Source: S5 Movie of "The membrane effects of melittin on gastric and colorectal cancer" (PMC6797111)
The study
The authors treat three human cancer cell lines (AGS, gastric; COLO205 and HCT-15, colorectal) with melittin and look at them over short times, up to 15 minutes, by several kinds of microscopy.

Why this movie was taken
It is the COLO205 part of a set with one movie per cell line. COLO205 is a semi-adherent colorectal adenocarcinoma line. Live cells were seeded overnight on poly-D-lysine-coated glass coverslips, stained for 30 min with the membrane dye DiI (red), and imaged in time lapse by confocal laser scanning microscopy before and after adding 20 µg/mL melittin in PBS. Single panel, one colour. The related figure covers the time before addition to 15 min after; the movie's frame interval, its exact duration and the frame of addition are not stated. No clock or scale bar is visible in the first and last frames. The black band at the bottom of the last frame is probably an unfinished scan.

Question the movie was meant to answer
Does the appearance of the DiI-stained cells change after melittin is added, and if so how, where and how soon?

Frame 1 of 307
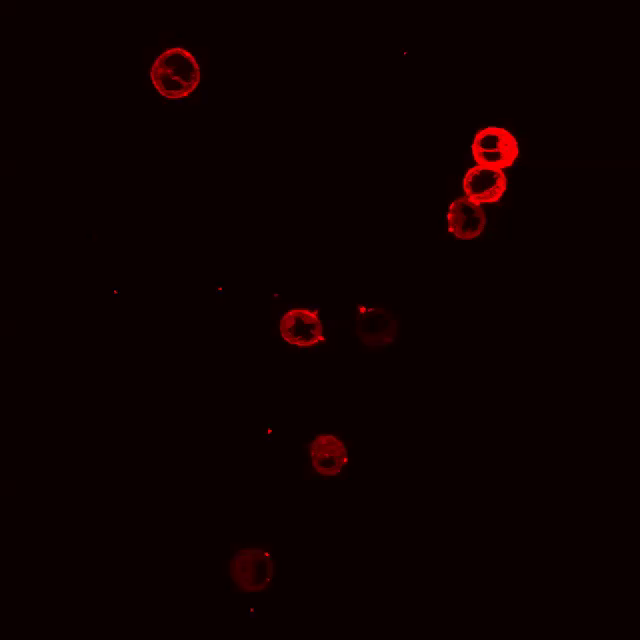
COLO205 cells keep their ion gradients and volume behind a plasma membrane, and that barrier is what melittin is about to test. Melittin is a short, cationic, amphipathic peptide; other work shows it inserting into lipid bilayers and, at sufficient density, making pores or disrupting them. Possible consequences include ion and water influx, swelling, blebbing, membrane shedding or rupture. DiI reports where lipid membrane is, so it can reveal rearrangement but does not directly measure leakage.

At this point, presumably before the peptide is added, eight cells are round and discrete, as expected of a semi-adherent line resting on poly-lysine, with three touching in a chain. Their outlines are mostly continuous, without large blebs. DiI has also reached internal membranes, probably by endocytosis and transfer during staining, filling the cytoplasm around unstained interiors that are probably nuclei. A stained strand crossing one such interior and the lobed shape of others suggest nuclear-envelope folds or irregular nuclei.

The cells differ greatly in DiI load, even between touching neighbours, reflecting uneven uptake, focal height or perhaps differing membrane condition. Several already carry small surface dots or projections, either dye aggregates or membrane protrusions, so only new or growing ones would count as a response.

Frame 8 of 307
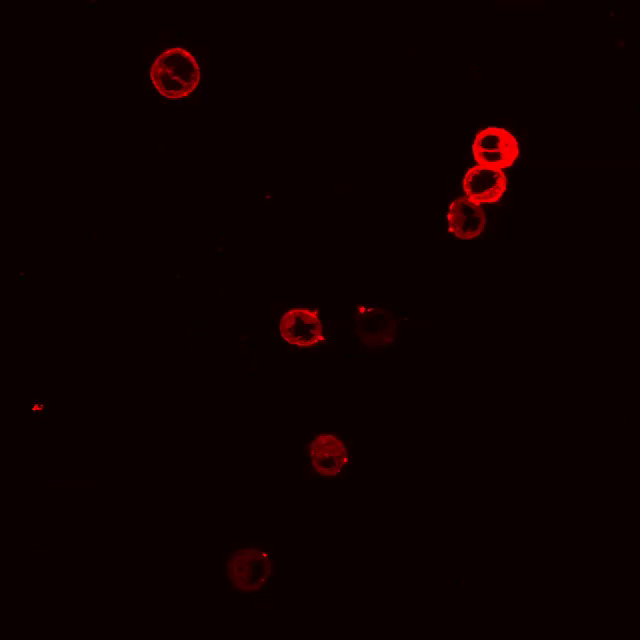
The COLO205 cells hold their shape and membrane organisation over this interval, so there is no sign yet of a melittin response. All eight stay round and about the same size, and the chain of three keeps its contacts. The strand across the top cell's interior, the lobed interiors and the surface dots also persist almost unchanged. DiI-bearing membranes are therefore stable at this sampling rate, either because the peptide is not yet present or because it has not visibly acted; the movie does not say which.

The dots that stay with their cells are probably anchored there, as protrusions or adherent dye. The specks between cells change position from frame to frame and none is seen leaving a cell, so they are more likely dye aggregates or old membrane debris carried in the medium than shed vesicles. The dim lowest cell shifts slightly and its internal pattern changes a little, probably rocking on a loose attachment.

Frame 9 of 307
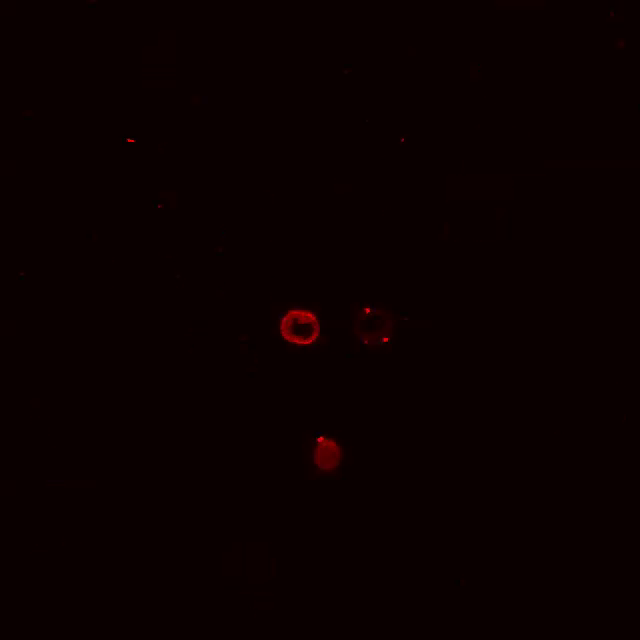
Five of the eight COLO205 cells, including the whole chain of three, leave the imaged plane in a single frame step, most likely swept off the coverslip by fluid as melittin in PBS is added. This semi-adherent line holds its substrate weakly, and the debris speck near the cells also disappears while new specks arrive, as flow would cause. Instant lysis is a poor explanation, because DiI stays in membrane and ruptured cells should leave stained ghosts or fragments, yet nothing remains where these cells sat. A pause in recording may hide the transition, so its speed is unknown.

The three survivors keep their places and their stained bodies, but their surface dots and interior patterns differ. The bright cell looks about 8% narrower and shows neither of its two flank projections; the lowest survivor becomes a filled disc about a quarter narrower without an unstained interior, probably a slice nearer its cap after a focus shift or cell rolling. A displaced slice would narrow both at once, so these are not yet evidence of shrinkage or membrane damage, and the cells before this step remain the better baseline.

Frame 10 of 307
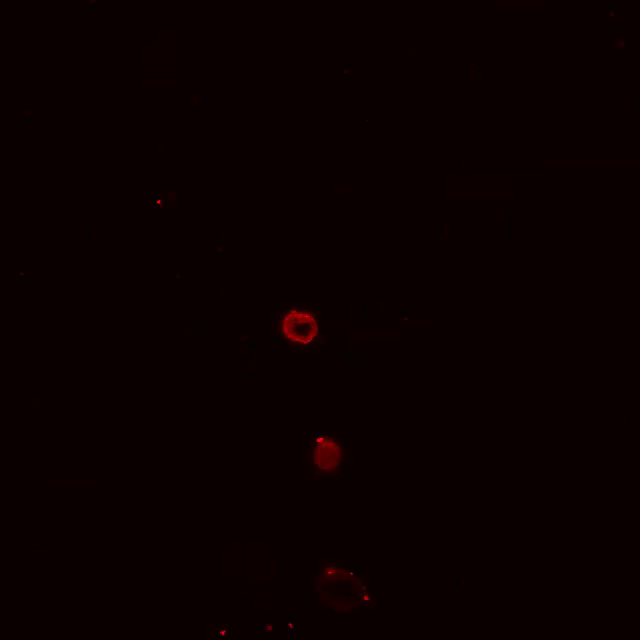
Flow, or its aftermath, is probably still moving loosely held COLO205 cells. The dim cell beside the bright one is gone, and a similarly dim cell with surface dots appears farther down. It may be the same cell, carried and rolled, but the dot spacing and outline differ enough that a newcomer is equally possible. Neither reading requires lysis, and only two of the original cells now remain in place.

The brightly stained cell stays attached but narrows by almost another tenth, with a more uneven outline, a small bump at its upper edge and a smaller unstained interior. The filled cell below it keeps the narrow, featureless disc it took on in the previous step, so its slice is still displaced from where it was before the disturbance. The bright cell's further narrowing therefore most simply continues that displacement, as tilt or defocus of a cell still being pushed. Melittin starting to perturb its membrane and cortex cannot be excluded from one step, but continued narrowing or growth of the bump once the original view returned would be needed to favour a peptide response.

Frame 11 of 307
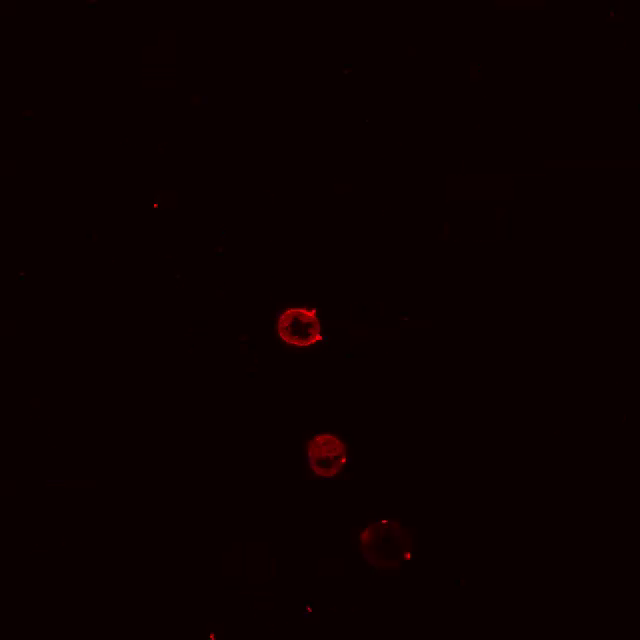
The two attached COLO205 cells return to almost the appearance they had before the disturbance, so the narrowing of the last two frames was a displaced slice and not a melittin response. The bright cell regains its earlier width, its lobed interior and the same two DiI-stained projections on the same flank. These projections were present from the start of the movie and are therefore old structures, not early blebs. The filled cell regains its unstained interior, probably nucleus, and the dot on its flank, and is only about 2–3% wider than before. Osmotic swelling would not restore so many individual features together, whereas recovery of the original focal plane would.

This recovery also gives a useful baseline: up to this frame neither attached cell shows a lasting change in surface, size or internal membranes, even though fluid has already swept most of the field away. Either the peptide has not yet acted visibly or it has only just arrived.

The dim cell, probably the one seen lower down before, keeps its size but drifts by more than its own width and its dots rearrange, as expected if it is loose and rolling.

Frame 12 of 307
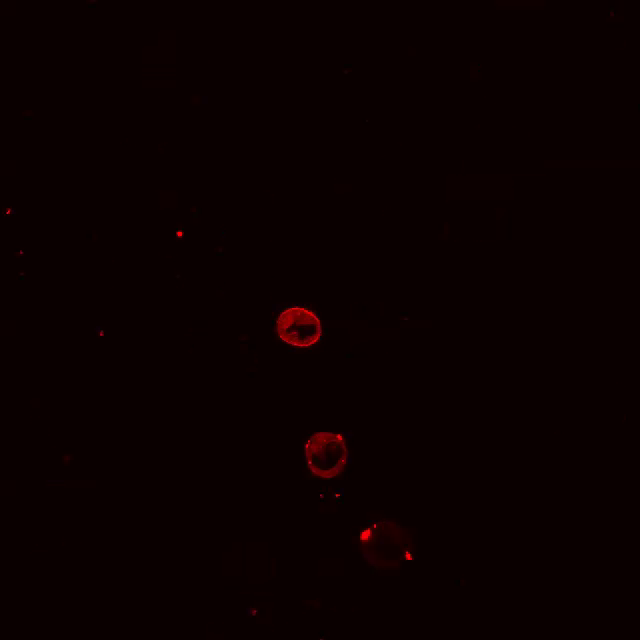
The attached COLO205 cells now change abruptly, and this is the first step that could be a real melittin response, although a deeper slice could produce it too. The filled cell becomes about 11% wider in one frame, and its unstained interior, probably nucleus, grows more than threefold in area. Water entering through a leaky membrane would enlarge cell and nucleus together; a more equatorial slice would do the same. Since the previous frame had recovered the original view, a second focus change is needed to explain this without swelling.

The bright cell widens only by about 3% and keeps a smooth, continuous DiI-stained rim, but both flank projections disappear and the lobes of its interior are redrawn. The projections may have left the slice, retracted, or been taken up as the surface tightened.

Several small DiI-rich dots now mark the filled cell's rim. They could be existing protrusions newly in focus, adherent debris or early membrane clustering by melittin. Two specks lie just outside it, but others appear far from any cell, so local shedding is unproven.

The dim cell now holds its place, while one surface patch brightens and enlarges: membrane accumulation or a focus effect.

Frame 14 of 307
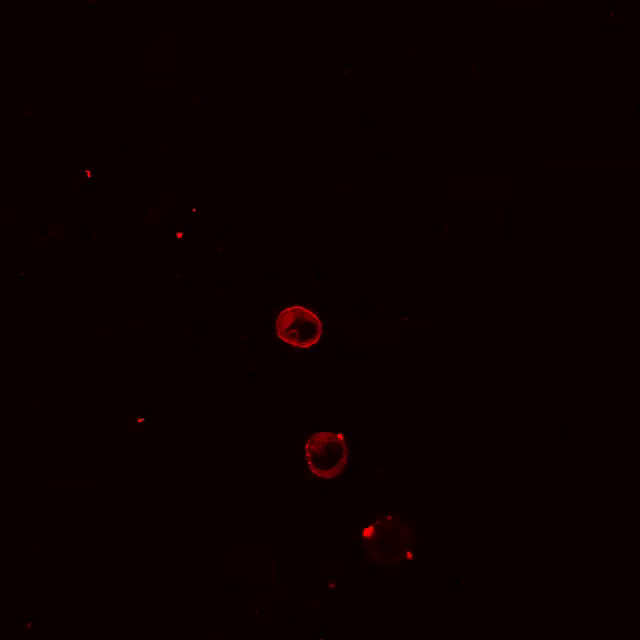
The unstained regions inside both attached COLO205 cells, probably their nuclei, keep opening while the closed cell surfaces widen only slightly, a pattern that early swelling explains at least as well as focus drift. Over two frames the interior of the bright cell gains nearly half its area and that of the filled cell about a fifth, and both edges become smoother, as if a folded nuclear envelope were being filled out. A stationary speck on the substrate stays almost equally bright and sharp meanwhile, so the focal plane has probably not moved far, although an individual cell could still settle or tilt. In the bright cell, a small loop of DiI-stained membrane now projects into the interior, perhaps a nuclear-envelope fold.

The filled cell keeps its large dot and the row of small dots along one flank, so these are attached structures rather than passing debris. They have not grown into blebs. The two specks below it vanish within one frame while others come and go across the field, which weakens local shedding as their source.

The dim cell holds still, then shifts slightly as its small dots rearrange along the rim, so my earlier remark that it held its place was only briefly true. It is probably still rocking on a loose attachment.

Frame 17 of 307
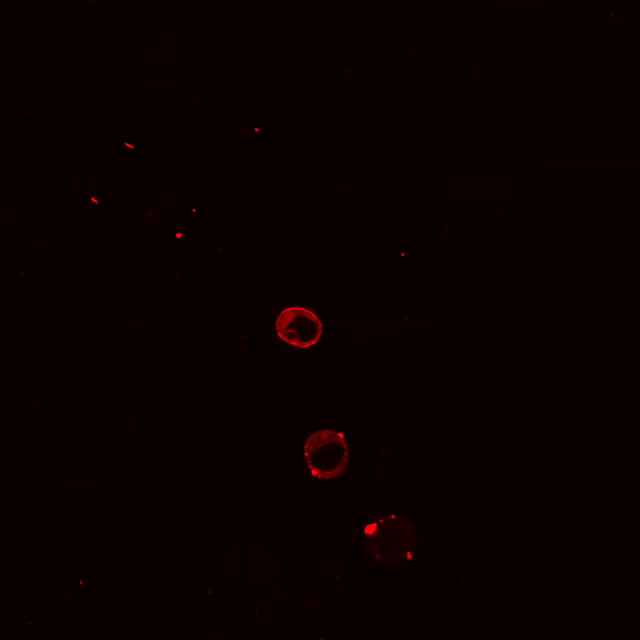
The filled COLO205 cell goes on widening, by about 4% in three frames, and the unstained interiors of both attached cells enlarge by a fifth to a quarter, before the filled cell's width levels off. Swelling is now the stronger reading: stationary specks away from the cells stay sharp over these frames, so a shifting focal plane is less likely, although a cell settling on its own cannot be excluded. Water entry through peptide-permeabilised membrane would fit, since other pore-forming agents swell cells by colloid-osmotic flow (PMC6024578), but DiI does not report leakage.

The filled cell also gains a DiI-rich spot at its lower rim, the first surface feature here to build up over several frames and then hold. It starts as one of the small dots along that flank and becomes brighter and larger, while fainter dots appear on the opposite flank. Melittin could be clustering membrane or starting a small bleb there, or the widening cell could bring an existing protrusion into view.

The brightly stained neighbour argues against general membrane breakdown: its rim stays smooth and closed, its size is almost unchanged, and the internal membrane loop persists with a slightly clearer outline.

The dim cell keeps its large patch and shifts only slightly, while small rim dots become clearer. Drifting specks still come and go, with none seen leaving a cell.

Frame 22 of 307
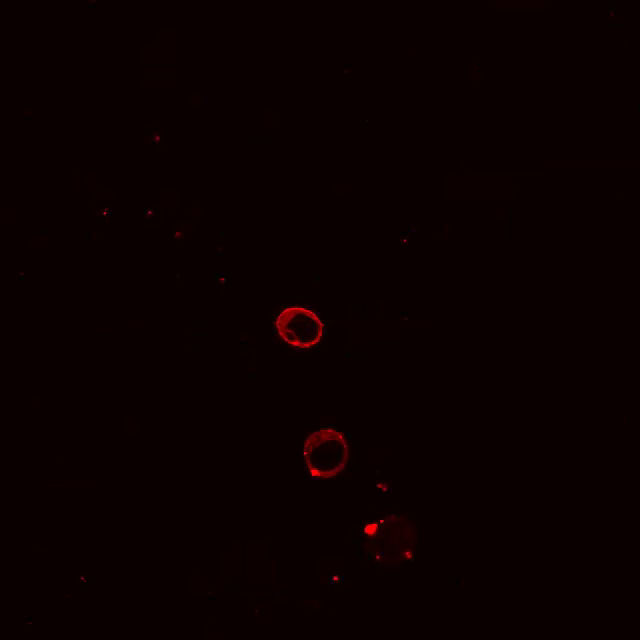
The COLO205 cells stop widening but their unstained interiors, probably nuclei, go on enlarging by about 15% in both attached cells, leaving smooth, rounded contours where the bright cell's was lobed. The surfaces remain closed. This would fit cells that have reached a swollen state while their nuclei are still filling out. However, two stationary specks that had stayed sharp now dim strongly, so the focal plane probably shifts during this interval and part of the change may be optical.

The filled cell's long-standing dot fades over several frames, leaving only fine points on that flank. Gradual fading in place suits a protrusion leaving the slice better than abrupt shedding, though retraction or slow dispersal is possible. The spot at that cell's lower rim persists without clear growth, which weakens the case for an expanding bleb. In the brightly stained cell, the internal membrane loop becomes a more complete ring, perhaps an envelope fold or vesicle cut differently, and tiny points appear on its flanks; these may be early protrusions only if they enlarge.

The dim cell keeps its patch, while one rim dot disappears and another brightens. Specks appear between it and the filled cell, but none is seen detaching from either.

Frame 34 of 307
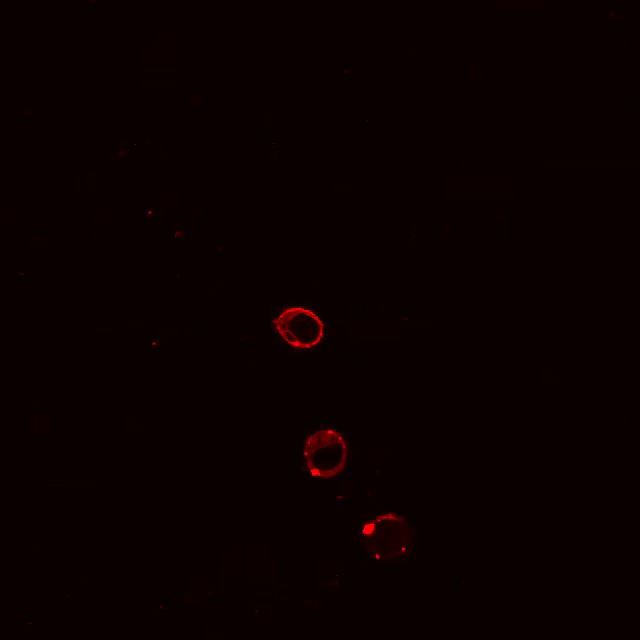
The brightly stained COLO205 cell now bulges locally: its outer flank draws out into a small point that builds over several frames, while the rest of the rim stays closed. The stained cytoplasm beside it becomes paler and the rim more beaded. This is the best candidate yet for a local melittin effect, perhaps an early bleb where the membrane is loosening from the cortex. An existing protrusion entering the slice could look similar, so continued growth would decide.

The filled cell becomes about 2% narrower and its unstained interior contracts by nearly a quarter, which suits a slice moving away from the equator or a first partial reversal of its earlier widening. Just beside the DiI-rich spot at its lower rim, a very faint, low bulge becomes detectable in the second half of the interval. It is far dimmer than the rim and so could be a thin-walled bleb starting or merely blur from membrane above or below the slice. The spot itself holds without growing, and a dot beside the rim appears once and is gone, probably passing debris.

The dim cell gradually gains a beaded arc of DiI-rich membrane beside its large patch, while its outline tightens by almost a tenth. Membrane gathering there is possible, but this loosely held cell also shifts at the end, so rolling or focus change explains it equally well.

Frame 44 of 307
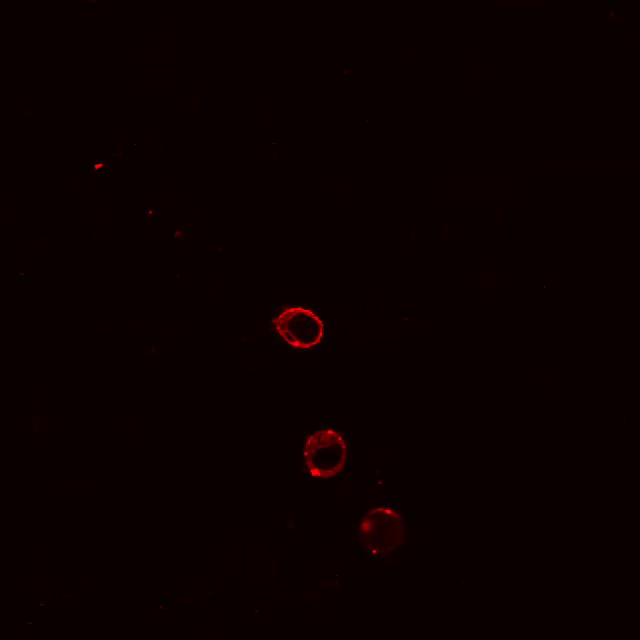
The loosely held dim COLO205 cell is probably rolling or lifting again, not losing membrane. Its large DiI-rich patch fades and blurs mainly over the first half of the interval, then holds, while one rim dot is lost and the beaded arc becomes a smoother crescent with one bright spot. The cell also shifts slightly toward its neighbour and stains more evenly inside, as a slice nearer its cap would. The other two cells stay sharp, so this is local motion and not a field-wide focus change. Melittin could instead be dispersing the patch into the surrounding membrane, or letting dye reach internal membranes, but the movement makes that harder to claim.

The brightly stained cell keeps its pointed flank without clear growth, which weakens my reading of it as an expanding bleb; its rim and internal ring persist. The filled cell holds its lower spot and size, with its unstained interior slightly smaller. Neither shows swelling or rupture, and the passing specks have no visible origin in a cell.

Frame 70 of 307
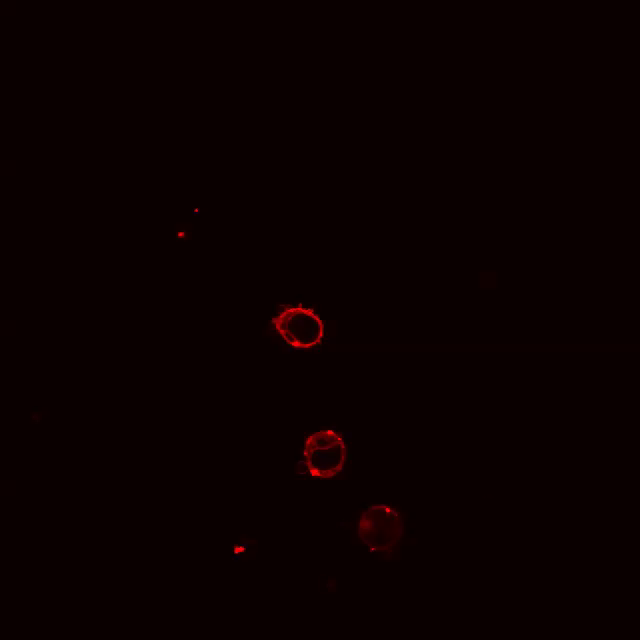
The filled COLO205 cell now develops a clear surface bleb, a convincing candidate for a melittin response. The very faint, low bulge that had already begun beside its DiI-rich spot enlarges about a third of the way through the interval and becomes a thin-walled ring by the end. The cell's size and rim dots hold steady, but stationary specks on the substrate come back into focus over the same frames, so the slice is moving and may help reveal the ring. A growing outline is still better explained by membrane lifting off the cortex and filling with fluid, perhaps after peptide insertion weakens that link or lets in ions and water. The sudden sharpening of the ring near the end is partly a refresh of the compressed video and should not be read as rapid growth. I had discounted blebbing at the neighbouring spot because it did not grow; the bulge reopens that possibility.

Inside the same cell, the cytoplasm gradually clears above a sharper curved membrane, suggesting a swelling vacuole or a separating nuclear envelope. The bright cell's upper rim becomes beaded and sprouts small points and faint wisps late in the interval, while its main outline stays closed. The dim cell fades and shifts slightly, with a faint haze at its edge that is too weak to interpret. No cell ruptures, and the drifting clumps still have no visible cellular source.

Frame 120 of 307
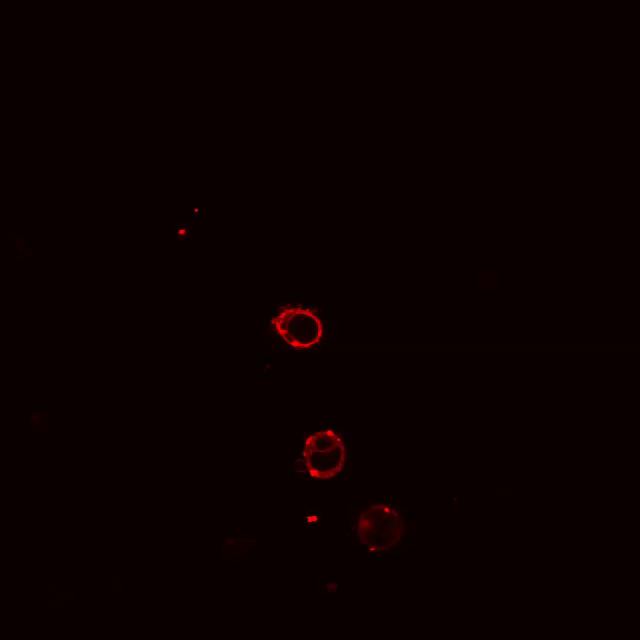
The blebbing COLO205 cells settle into a slow, sustained response without bursting. The filled cell keeps its thin-walled bulge throughout as a closed faint ring, with little further growth. Such persistence makes a true bleb more likely than passing debris; its wall stains far less than the cell rim, perhaps because little membrane is stretched over a fluid-filled space. Inside this cell, the cytoplasm beside the nucleus gradually empties of DiI-bearing membrane and the curved boundary sharpens, leaving two clear compartments. A swelling vacuole, probably from water entry or organelle dilation, now fits better than a separating nuclear envelope, though DiI cannot identify it.

The brightly stained cell gradually converts its scattered upper points into a fringe of small, faint projections resembling tiny blebs, while the main rim stays closed and the cell's size barely changes. Melittin could be loosening membrane from cortex in patches, but without an untreated control this remains inference.

The dim cell loses its edge haze, so that was not lasting blebbing. Passing specks still have no visible cellular origin.

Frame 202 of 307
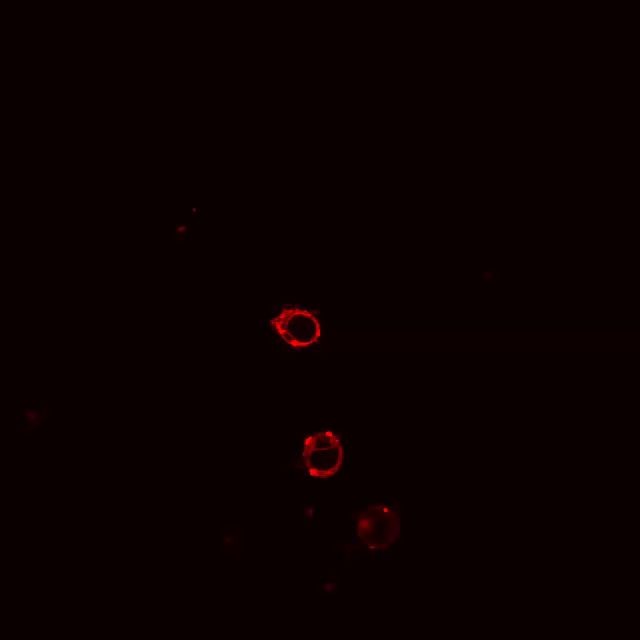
All three COLO205 cells now narrow together, by about 4–5% in diameter, while the filled cell loses its thin-walled bulge and every main surface stays closed. Shared narrowing could be loss of volume as solutes and water escape or are expelled; in other work melittin reduced red-cell volume by about 12% (PMC5571175). However, the stationary specks dim over the same frames, so a drifting slice could contribute.

The bulge blurs from a ring into a small haze, which lingers and then fades. The apparent suddenness of that blurring coincides with a refresh of the compressed video, so its true speed is unknown. The bleb may have retracted as actin reassembled beneath it, as is thought to happen in other cells (PMC4632591), its thin wall may have failed, or it may have left the slice. My description of a sustained bleb was therefore too firm.

Inside this cell, the curved membrane flattens late and the compartment above it becomes smaller and less clear. That argues against steady vacuole swelling; partial volume loss or a different slice fits better.

The brightly stained cell keeps its upper fringe and pointed flank, and the gap between its inner and outer membranes becomes clearer. Persistent surface roughening is now the stronger candidate for a local melittin effect, perhaps from membrane–cortex loosening. No cell shows wholesale rupture, although DiI cannot exclude small pores.

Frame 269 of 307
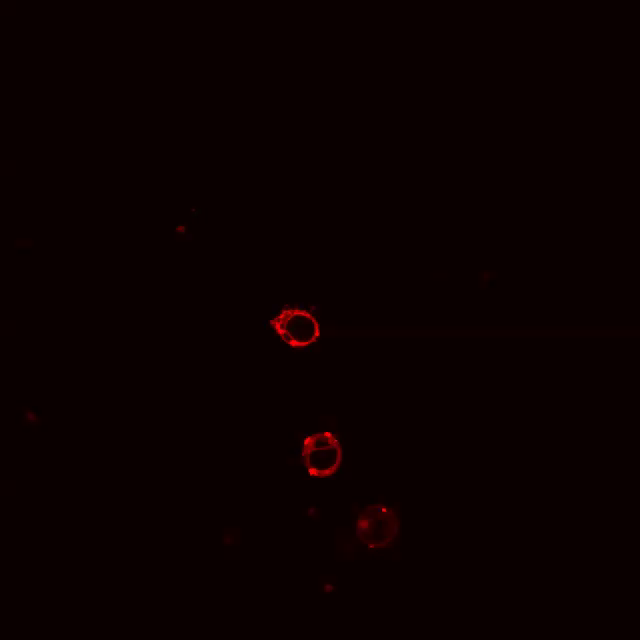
The attached COLO205 cells keep their altered surfaces without progressing to rupture, but they continue to narrow slowly, the filled one by a little over 2% in diameter and the bright one by about 1%. Stationary specks hold nearly constant brightness until the last frames, so this slow narrowing is not simply progressive defocus and may be continued loss of volume. The brightly stained cell holds its pointed flank, beaded upper fringe and the gap between its inner and outer membranes, with a faint point now slightly clearer just above the fringe. Lasting roughness without spread suggests a local membrane–cortex change that has stabilised, although this movie cannot tie it to melittin.

The filled cell shows no new bulge where its thin-walled one was lost, and the remaining haze fades almost completely. Repeated bleb cycling at that site is therefore not seen, and retraction, wall failure and focus drift all remain possible. Its curved membrane still divides the interior, while the smaller compartment looks slightly tighter, again arguing against a steadily swelling vacuole. A faint wisp beyond its upper rim appears and then fades, with no visible detachment from the cell.

The dim cell's patch becomes more compact and its centre slightly clearer, probably from small rocking or focus drift. Closed outlines argue against gross lysis but cannot exclude small pores.

